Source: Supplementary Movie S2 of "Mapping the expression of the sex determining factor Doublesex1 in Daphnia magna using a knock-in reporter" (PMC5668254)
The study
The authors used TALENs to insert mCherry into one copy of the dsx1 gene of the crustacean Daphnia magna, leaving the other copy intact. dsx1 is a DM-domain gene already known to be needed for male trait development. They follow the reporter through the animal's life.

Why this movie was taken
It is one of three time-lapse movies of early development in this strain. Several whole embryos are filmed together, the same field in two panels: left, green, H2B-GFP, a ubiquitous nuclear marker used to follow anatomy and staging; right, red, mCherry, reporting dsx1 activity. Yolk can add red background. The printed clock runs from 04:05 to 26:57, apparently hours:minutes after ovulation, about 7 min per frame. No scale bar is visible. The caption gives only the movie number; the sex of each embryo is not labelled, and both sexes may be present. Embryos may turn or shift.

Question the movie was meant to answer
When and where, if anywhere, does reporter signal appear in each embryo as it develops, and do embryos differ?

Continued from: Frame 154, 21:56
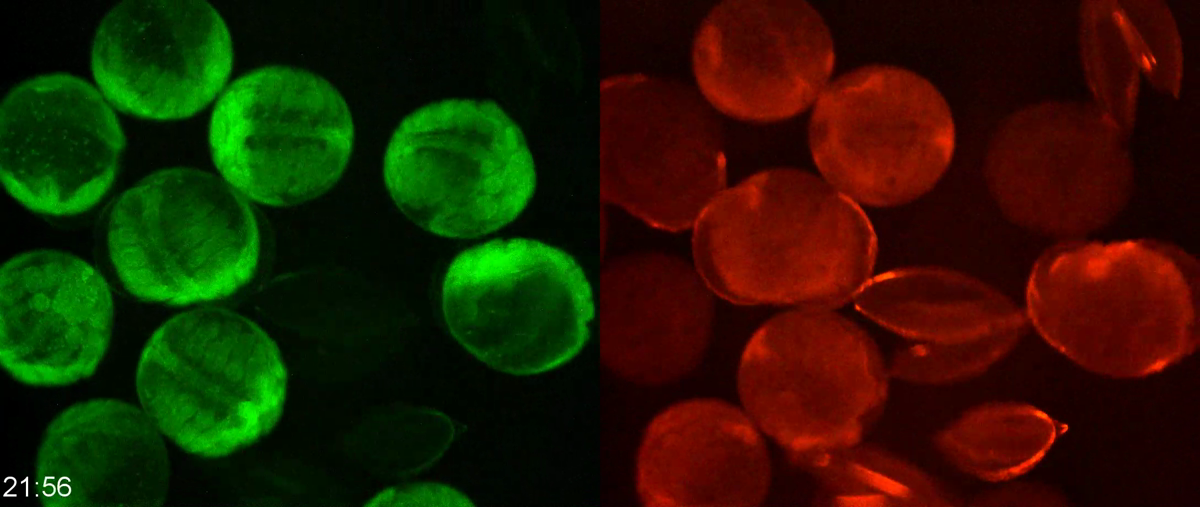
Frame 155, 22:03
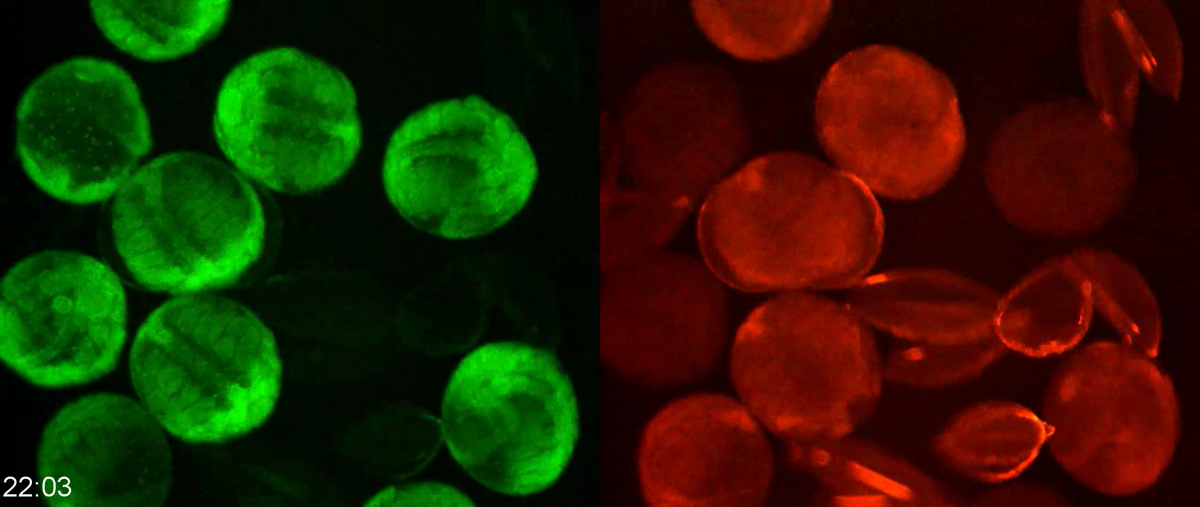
Two more embryos complete shell shedding within these seven minutes, one on each side of the dsx1 divide. The male-like embryo below the dark upper-right female has slipped free of its case, which stays behind as a split, bright-edged husk with almost no H2B-GFP. The upper-left female-like embryo, stalled since 21:35, also rolls away from a faint empty case. It probably shoves the top male-like embryo outward as it goes. The upper-centre male starts too: it tilts, stretches and gains a brighter mCherry-channel rim, as the others did when their shells gave way. All four presumptive females now appear free, while the middle-left male still sits in its loosened shell.

The freed male-like embryo rounds up with a smooth edge, so some of the scalloping I read at 21:56 as segments or limb buds may have been tissue buckled by the shell, although rotation could also hide it. Without its glowing case, it keeps a small mCherry-brighter patch near one edge, supporting embryonic dsx1 activity there. The freed female-like embryo stays uniformly dark, so the reporter difference persists outside the shell.

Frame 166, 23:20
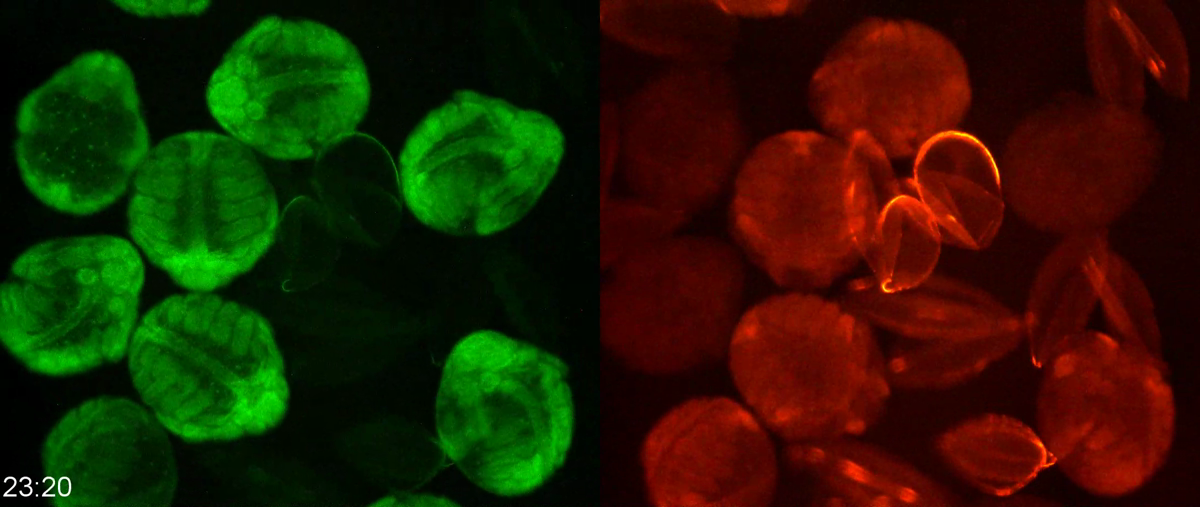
Five of the six presumptive males have now shed their outer shells: the upper-centre embryo leaves its husk by 22:10 and the middle-left by 22:24, while the top one has mostly left view. Slower shaping follows. In the middle-left and centre males, paired transverse blocks sharpen beside the midline, and by 23:20 their outer edges are scalloped. These are probably segments growing early limb buds. Because the scallops appear without shells, tissue bulging is real, whatever caused the earlier 21:56 margin. Presumptive females also lose their round outline, so both groups progress, probably as growing tissue is freed from the stiff shell.

The freed males show dsx1 activity at set places along the axis. In the middle-left male, rotation brings a small mCherry patch onto the midline end opposite the dense, head-like H2B-GFP tissue, supporting posterior activity, and an oblique streak lies on its flank near the head-trunk boundary by 22:38; an empty shell hides the other flank. The centre male also keeps bright spots at its posterior end and on both flanks toward the head. The flank signals fit the head-trunk domain seen before shedding. The upper-centre male's diffuse glow fades around shedding, so the shell probably contributed to it. Other small spots could be reporter or thicker tissue. The visible females remain without foci.

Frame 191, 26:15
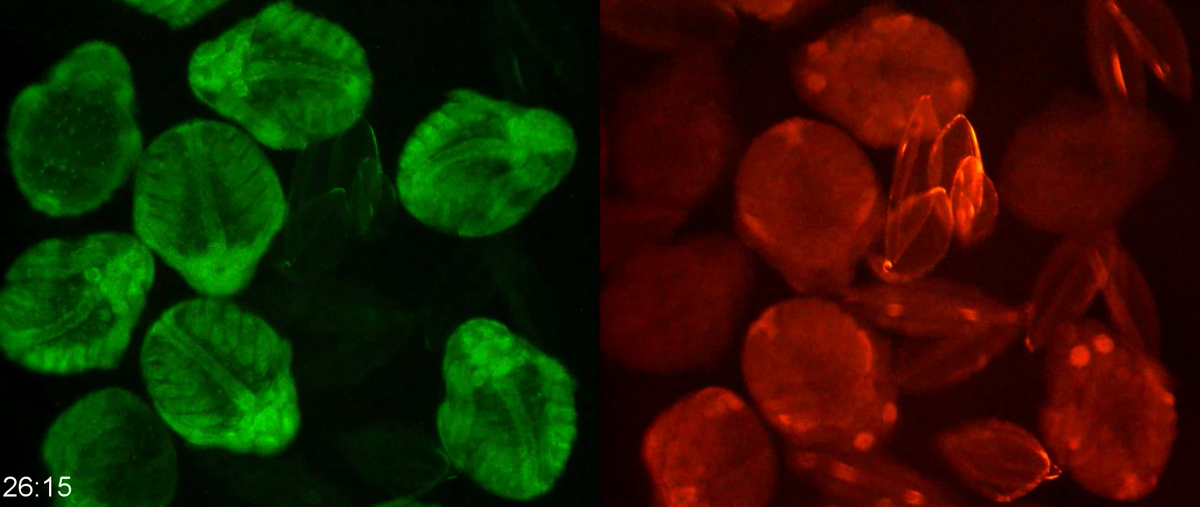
The presumptive males now concentrate dsx1 activity in paired groups of head cells, probably the first antenna primordia. In the male below the upper-right female, one round mCherry focus, already faint at 23:20, strengthens from about 24:16, and two sharp foci lie side by side on the head by 25:19. The embryo's midline swings into view meanwhile, so rotation may have revealed the second. A similar pair sharpens on the centre male's head, and weaker head foci appear in the upper-centre male. First antenna buds are a reported dsx1 site in male embryos (PMC9043111), and longer first antennae are a known Dsx1-dependent male trait, so this probably marks future male structures long before they differ. These foci make reporter likelier than thick tissue for several marginal spots I left open at 23:20.

The middle-left male now shows two oblique lateral streaks near its head-trunk boundary, the second coming clear as an empty shell drifts off. They probably mark the first thoracic limbs, another reported site, where males later form a hook for holding the female. This male and the upper-centre and centre ones also keep a posterior focus, so the early domain persists beside the new ones.

Both groups narrow into a protruding head and segmented trunk. The visible female heads are equally dense in H2B-GFP yet stay dark, arguing against bleed-through or delay.

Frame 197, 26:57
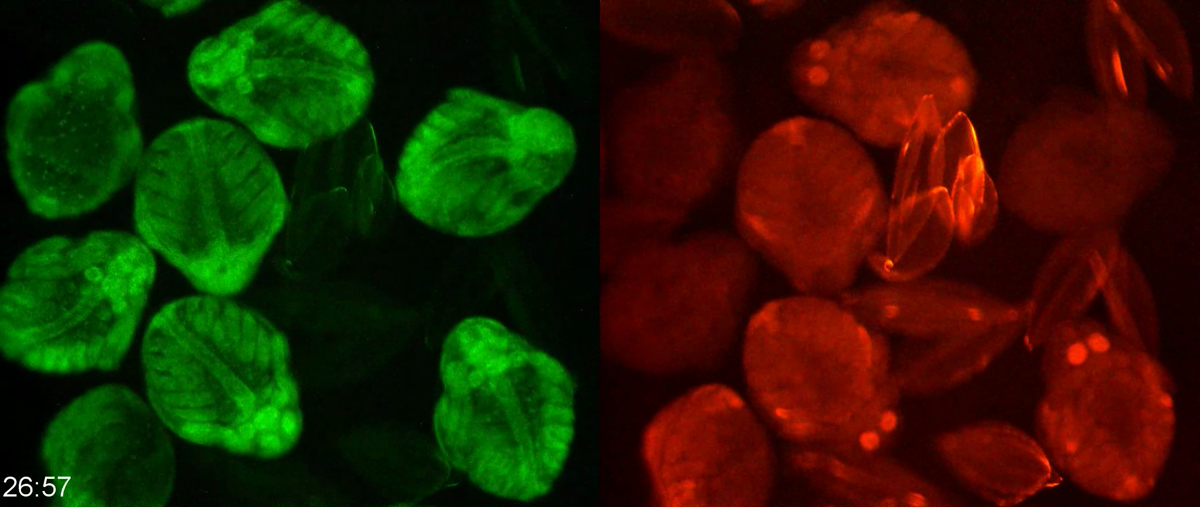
The presumptive males keep building dsx1-expressing head primordia, and the upper-centre male now has a clear symmetrical pair. Its second focus, faint beside the first at 26:15, becomes a distinct round mCherry spot by 26:57. In the centre male the weaker focus also brightens until it approaches the first. Because the heads turn slightly, some of this gain may be focus or tilt, and the whole field brightens a little, females included, but the same pattern in three embryos supports dsx1 activity in paired first antenna primordia.

The centre male's head meanwhile divides into rounder, sharper H2B-GFP lobes, probably appendage buds. mCherry marks only two of them, so dsx1 is restricted to particular primordia. The two foci also lie closer together, through medial tissue movement or rotation.

The middle-left male keeps its lateral streaks but shows no head pair, perhaps because of its orientation or stage. The visible females show comparable head lobing without foci, so by the movie's end the embryos differ in dsx1 activity while body form remains broadly alike.

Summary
Environmental signals set *Daphnia* sex, and males use Dsx1 to build male traits. Ten yolky embryos cleave (04:05), form a blastoderm by 07:00 and probably gastrulate from about 07:56. Six then switch on the dsx1 reporter. mCherry gathers over the nuclear-dense edge in three of them from about 10:20–11:05, and from 12:15 to 14:00 a compact group shifts away from that edge by about 0.3 embryo diameters in the embryo seen best. It is probably a migrating cell mass bound for the posterior. As the germ band forms, the posterior signal stretches and softens but persists, and from about 16:06 a second domain appears at the head-trunk boundary, followed by fine trunk stripes. Embryos of both groups shed their outer shells from 21:07, most by 22:24, probably through osmotic swelling. Freed embryos protrude a head and a segmented trunk with probable limb buds. Paired head foci, probably first antenna primordia, strengthen from about 24:16 and are clear in three embryos by 26:57. Four embryos build similar bodies without foci, so dsx1 activity diverges while overall form remains alike.

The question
The movie answers this clearly for presence and timing, but only partly for tissue and sex. Embryos differ: six gain localised mCherry and four never show a comparable focus while in view. No patterned signal exists from 04:05 to 09:55; edge patches appear by about 11:00, a compact focus is clear at 14:42, head-trunk arcs by 17:37, and posterior, lateral and head foci coexist at 26:57. Dense H2B-GFP in dark embryos argues against bleed-through, and their continued morphogenesis argues against delay. Calling them males and females is an inference, supported by published male imaging of this strain that shows the same sites (PMC9043111). That work also reports a weaker early version in females, and two dark embryos have a slight early rise that could fit. Posterior, first-limb and antennal identities rest on position and shape. Shell and yolk fluorescence obscure weak signal, reporter maturation postdates activation, and rotation or loss from view limits tracking.

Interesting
First, dsx1 appears in a compact moving group long before the two groups differ in body form. Published work likens such cells to an organiser. I am confident of the focus, moderately so of migration. Photoconverting these cells and co-staining dsx1 with cumulus, blastopore and germline markers would test it; dsx1 knockdown would test function.

Second, posterior, head-trunk and antennal signals arise in sequence and then coexist. Separate enhancers could drive them, although migrating cells could link some. My confidence is low to moderate. Lineage tracing, intronic dsx1 in situ and enhancer deletions would distinguish these.

Third, the four dark embryos are slightly smaller and dimmer in mCherry already at 04:05, yet in the companion movie of other embryos the four that stay dark start brighter than most that later gain reporter. The initial glow therefore probably reflects clutch or yolk and does not predict dsx1. My confidence is moderate. Comparing sexed, stage-matched clutches with and without the reporter would test this.

